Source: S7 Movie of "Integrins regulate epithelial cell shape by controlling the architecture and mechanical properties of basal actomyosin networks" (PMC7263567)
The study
The authors use the follicular epithelium, the single layer of follicle cells around the Drosophila egg chamber, to ask what integrins do in the basal actomyosin networks and in cell shape. They compare control cells with cells mutant for the beta integrin gene mys, using live imaging and laser ablation.

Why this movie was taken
It is the control (wild-type) case of the laser ablation experiments used to measure tension at cell membranes. A cultured, living stage 9 egg chamber (label S9) expresses Resille-GFP, which marks cell membranes (shown in grey). The view is of the basal side of the follicle cells. A pulsed UV laser cuts one boundary between two control cells; cuts were made perpendicular to the anterior-posterior axis, in the central region. The yellow arrow presumably marks the target boundary. Single panel; the printed clock runs from 0 to 20 sec over 21 frames, although the caption gives 0.8 s between images. No scale bar is given.

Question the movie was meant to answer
How do the cell membranes behave when a single boundary between two wild-type cells is cut, and over what time?

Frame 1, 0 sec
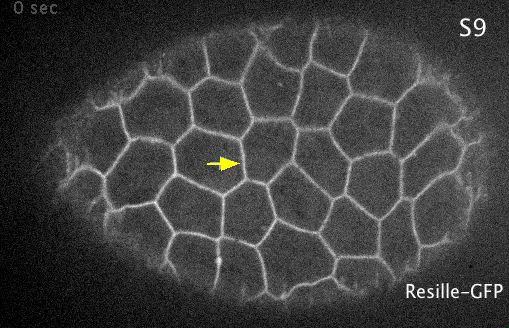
The follicle cells form a continuous, intact epithelium around the germline, seen here from their basal side, which faces the basement membrane. Resille-GFP outlines each cell as a polygon joined to its neighbours at mostly three-way vertices. Wispy membrane at the margins probably reflects the sheet curving through the focal plane, where the section grazes the cells' basal edges, perhaps including small protrusions.

From other work, stage 9 follicle cells carry basal actin bundles and myosin II, oriented largely across the anterior-posterior axis and anchored to the matrix through integrins. Myosin contraction pulls on the cell edges, while adhesion to neighbours and matrix, along with cytoplasmic pressure, resists it. Neither actomyosin nor integrin is labelled here, so membrane movement must report the forces.

The targeted boundary, shared by two central cells and running roughly across the egg chamber's long axis, is still unbroken and nearly straight between its two vertices. That shape fits a boundary under tension but cannot measure it, since balanced pressure in the two cells would also keep it straight. Cutting it tests this: if it bears tension, its vertices should spring apart, at an initial speed set by tension relative to drag from the cytoplasm and attachments. This wild-type response is the reference for mys mutant cells.

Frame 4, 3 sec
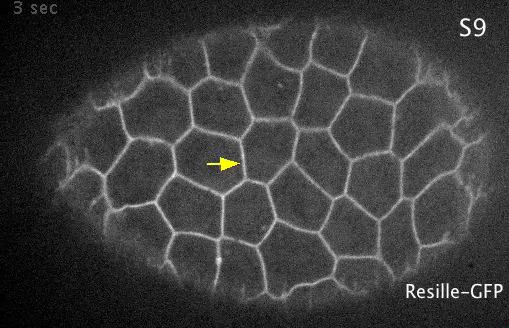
The epithelium stays in mechanical balance over these three seconds. The targeted boundary is still continuous and nearly straight, its two vertices have not separated, and the neighbouring cells keep their shapes, so there is no sign yet that the cut has been made.

Steady vertices do not mean the cells are slack: the pulls of the boundaries meeting at each vertex, together with cell pressure and matrix attachment, could simply cancel. In other work, basal myosin in follicle cells of about this age rises and falls over minutes, so a few seconds is probably too short for a contraction cycle to reshape a cell noticeably.

This quiet stretch therefore serves as the baseline. If the vertices move apart within a second or so of the cut, that movement can be credited to release of tension and not to drift or slow contraction.

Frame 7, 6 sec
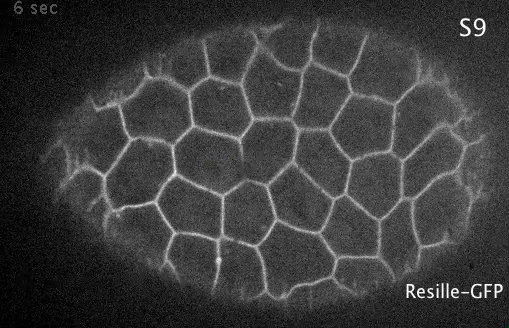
The boundary between the two central follicle cells has been hit by the laser. It is whole at clock 4 sec, but by 5 sec Resille-GFP is lost along its lower part, leaving a short stump hanging from the upper vertex. The lower vertex and the membrane beside it have also dimmed, so the damage or bleaching reaches that far. One flanking cell's interior dims slightly in the same second, so the pulse probably affected more than the boundary itself.

The mechanical response is only just starting. The two vertices separate by about 3% of their spacing through 6 sec, and the joint outline of the pair has widened by a similar few percent, while the neighbours keep their shapes. The fast recoil expected of a highly tense, lightly damped boundary has not appeared, so the gap mostly marks where the membrane signal was destroyed, not how far the ends pulled back.

Low tension could explain this, as could strong drag from basal attachment to the matrix, perhaps through integrins. Bleaching without full severing also remains possible, because Resille-GFP cannot show whether the cortex beneath was cut.

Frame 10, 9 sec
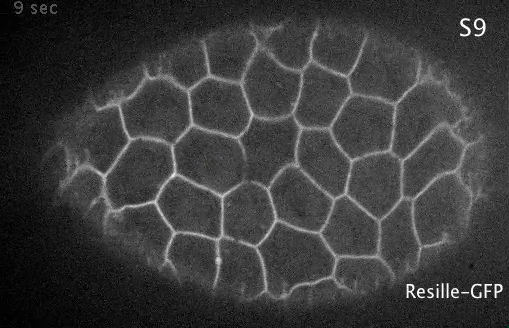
The wounded pair is being stretched open by its surroundings. The two vertices separate by a further 8% or so of their original spacing between 6 and 9 sec, with both ends moving comparably. The upper vertex does not move alone: the other corners along that side of the pair shift outward too. The pair's combined basal area is now about 8% above its starting value. The separation therefore reports more than the release of one boundary; the two cells probably resist their neighbours' pull less, perhaps because the cut damaged their basal cortex.

One flanking cell leads. Its corners move outward, and the neighbours' boundaries that meet those corners shorten by several percent, which fits those boundaries pulling on it. Yet by 8 sec its edges between the corners have begun to bow inward, and the surviving stump curves the same way. An edge curves toward the side with lower pressure, so this cell has probably also lost pressure, perhaps by leaking cytoplasm. Its interior has dimmed by over a tenth, far more than intact cells; leakage, bleaching or thinning of the signal as the surface spreads could each do that. The other flanking cell stays fuller.

A faint membrane line now joins the stump toward the cell below.

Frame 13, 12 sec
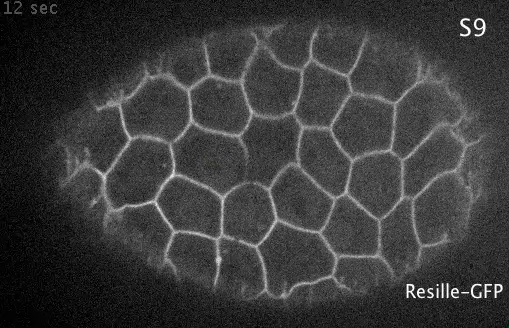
The mechanical change is now spreading to the second flanking cell, which kept its straight edges until 9 sec. Its upper border sags into it by 12 sec, and its lower borders bow inward too, so it is probably losing pressure, perhaps by leaking through its own wound or into its partner. The stump still curves into the first cell, whose pressure is therefore probably still the lower.

The second cell's corners also move outward, so inward-bowed edges do not mean shrinkage. The pair's combined basal area has reached about 12% above its starting value, and the vertices at the cut keep separating at nearly the same rate as before, to about 17% beyond their original spacing. The pull of the neighbours has not yet been balanced.

The neighbour below the cut bulges as a smooth dome where the targeted boundary used to meet it. A boundary pulling on that membrane should hold it in a kink, so the rounding suggests that pull is now weak or gone. Resille-GFP along the top of the dome stays dim, while the faint line below the stump persists. Some membrane may therefore bridge the gap, leaving the cortex weakened without the whole boundary being severed.

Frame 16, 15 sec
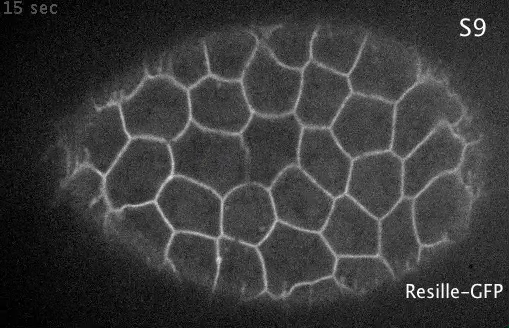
The wounded pair is still being pulled open and has not yet settled. Between 12 and 15 sec the vertices at the ends of the cut boundary separate by roughly another 8% of the original length, to about a quarter in all, and the pair's combined basal area grows from about 12% to 17% above its start. An almost steady rate since 6 sec is not the quick, decaying recoil of a single cut boundary; it fits a gradual loss of resistance in the two cells, strong drag, or both.

The second flanking cell now changes most visibly: its edges bow further inward while its outer corners are drawn away. The neighbours' boundaries that meet the pair are about a tenth shorter than before the cut, so the surroundings shorten as the pair widens. Lower pressure in the pair could bow the edges while this pull spreads the corners. Cells farther away barely change shape, so the disturbance stays local.

The faint membrane line from stump to dome persists while the stump dims. This fits Resille-GFP spreading along surviving membrane, though bleaching or a slight focus change could contribute. The dome shows no clear kink where the line meets it, so any bridge probably carries little tension. Restored membrane signal is not restored cortex.

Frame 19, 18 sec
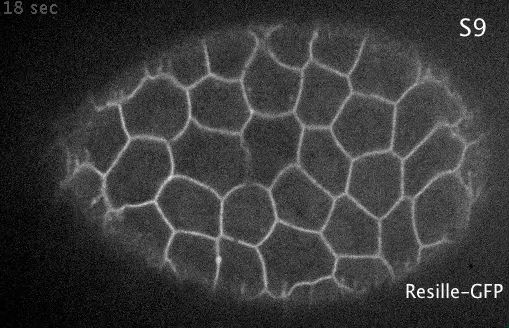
The wounded pair is now slowing toward a plateau. Between 15 and 18 sec the vertices at the ends of the cut boundary gain only about 3% more of the original length, and the pair's basal area rises from about 17% to 19% above its start, roughly half the earlier pace. Most of the visible opening therefore took about ten seconds after the cut, and the neighbours' pull is now nearly balanced, probably by basal attachments and the remaining cortex.

The surviving stump has become slightly more sinuous, bending between its vertex and its faint lower end even though the vertices are farther apart than before. A membrane carrying strong tension along its length should straighten, so this piece is probably slack, and any bridge to the dome still transmits little pull.

The two flanking cells keep their inward-bowed edges and widened corners. Any leak has probably slowed, or pressure has equalised while basal attachments hold their outlines. No sign of closure appears: the neighbours' edges bulge in, but the corners stay drawn back. In other epithelia, actomyosin repair usually takes minutes, so its absence here says little.

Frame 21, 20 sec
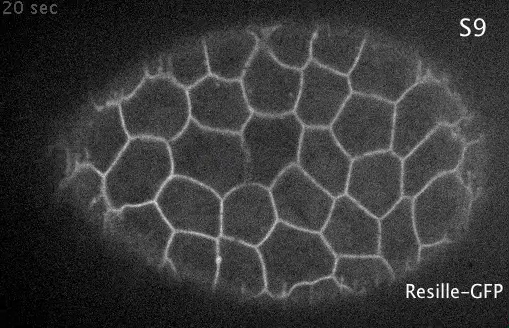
The wounded pair holds a plateau. From 18 to 20 sec the vertices at the ends of the cut boundary keep their spacing, the pair's basal area stays about a fifth above its starting value, the stump stays bent and dim above its faint continuation, and the neighbour below keeps its unkinked dome. Continuing movement is therefore too small to see, and any surviving bridge probably still carries little tension.

The two flanking cells keep their inward-bowed edges and outward-drawn corners, so they have not recovered their original shape, while the surrounding epithelium stays intact and nearly still. Basal matrix attachments and the neighbours' cortices probably hold the new balance.

For this wild-type boundary, the response is a slow vertex separation over about ten seconds, part of a general widening of both cells and mixed with apparent pressure loss. It shows that the surroundings were pulling on the pair, but it does not isolate the line tension of the cut boundary. Only the same cut in mys mutant cells, ideally comparing initial recoil speeds, can show what integrins change, and tension and drag would still need separating.

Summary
The follicle cells form a tight sheet in which the pull of each boundary is balanced by neighbouring boundaries, cell pressure and probably matrix attachment. Until clock 4 sec the targeted boundary stays whole and its vertices hold still. By 5 sec the laser has removed Resille-GFP from its lower part, yet the vertices separate by only about 3% of their spacing through 6 sec. They then move apart at a nearly steady rate until about 15 sec, slow by 18 sec and hold still to 20 sec.

The total separation is roughly a quarter to three tenths of the original length; the lower vertex is hard to place once the neighbour there rounds into a dome. It is part of a larger change: the two flanking cells together widen to about 20% more basal area, their corners drawn outward while the neighbours' boundaries that meet them shorten by about a tenth. At the same time the edges of both cells bow inward, one by 8 sec and the other by 12 sec, probably through pressure loss. Intact cells farther away barely change, and no repair is visible. If the caption's 0.8 s interval is right, all times shrink by a fifth.

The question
The movie answers this partly. After the cut (5 sec), the vertices of this wild-type boundary move apart over about ten seconds and then stop (compare 6, 9, 12, 15 and 20 sec). The surviving stump bends, and the neighbour below loses its kink and becomes a dome (12 sec onward), so the boundary probably carried tension that was released.

The size of that tension remains unclear. The upper vertex moves no farther than the other upper corners of the pair, so much of the separation reflects the whole pair giving way to its neighbours' pull. Drag, pressure loss and possibly incomplete severing also affect it. With one cut, no scale bar and uncertain timing, the movie gives no reliable recoil speed, and it cannot show what integrins do without the mys mutant comparison.

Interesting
1. The wounded cells widen at their corners even as their edges bow inward. Probably the cut weakens their basal actomyosin as well as their pressure, so neighbours stretch them. I am confident of the widening and moderately of this cause. They widen by about 10% across the egg chamber's long axis and 7% along it; in other stage 9 work, basal tension is far higher across that axis (PMC7174421). Labelled myosin would show whether the basal network is lost, a soluble dye would show leakage, and a puncture away from the boundary would separate pressure from line tension.

2. Resille-GFP disappears a second or more before clear vertex movement, and the movement then lacks a fast start. The cortex may fail later than the membrane signal, or gradual loss of resistance in both cells may drive the separation. My confidence is low at this frame rate. Faster imaging with labelled myosin or actin, plus a bleach-only control at lower laser power, could test this.

3. A faint line reappears below the stump by 9 sec and persists, while the stump dims and bends. Unbleached protein may be spreading along slack surviving membrane; resealing or a focus change is possible. I am fairly sure the line is real and unsure of its cause. The top of the dome does not visibly regain signal, so recovery is not general. Bleaching recovery measurements, z-stacks, and a second cut through the line would help.

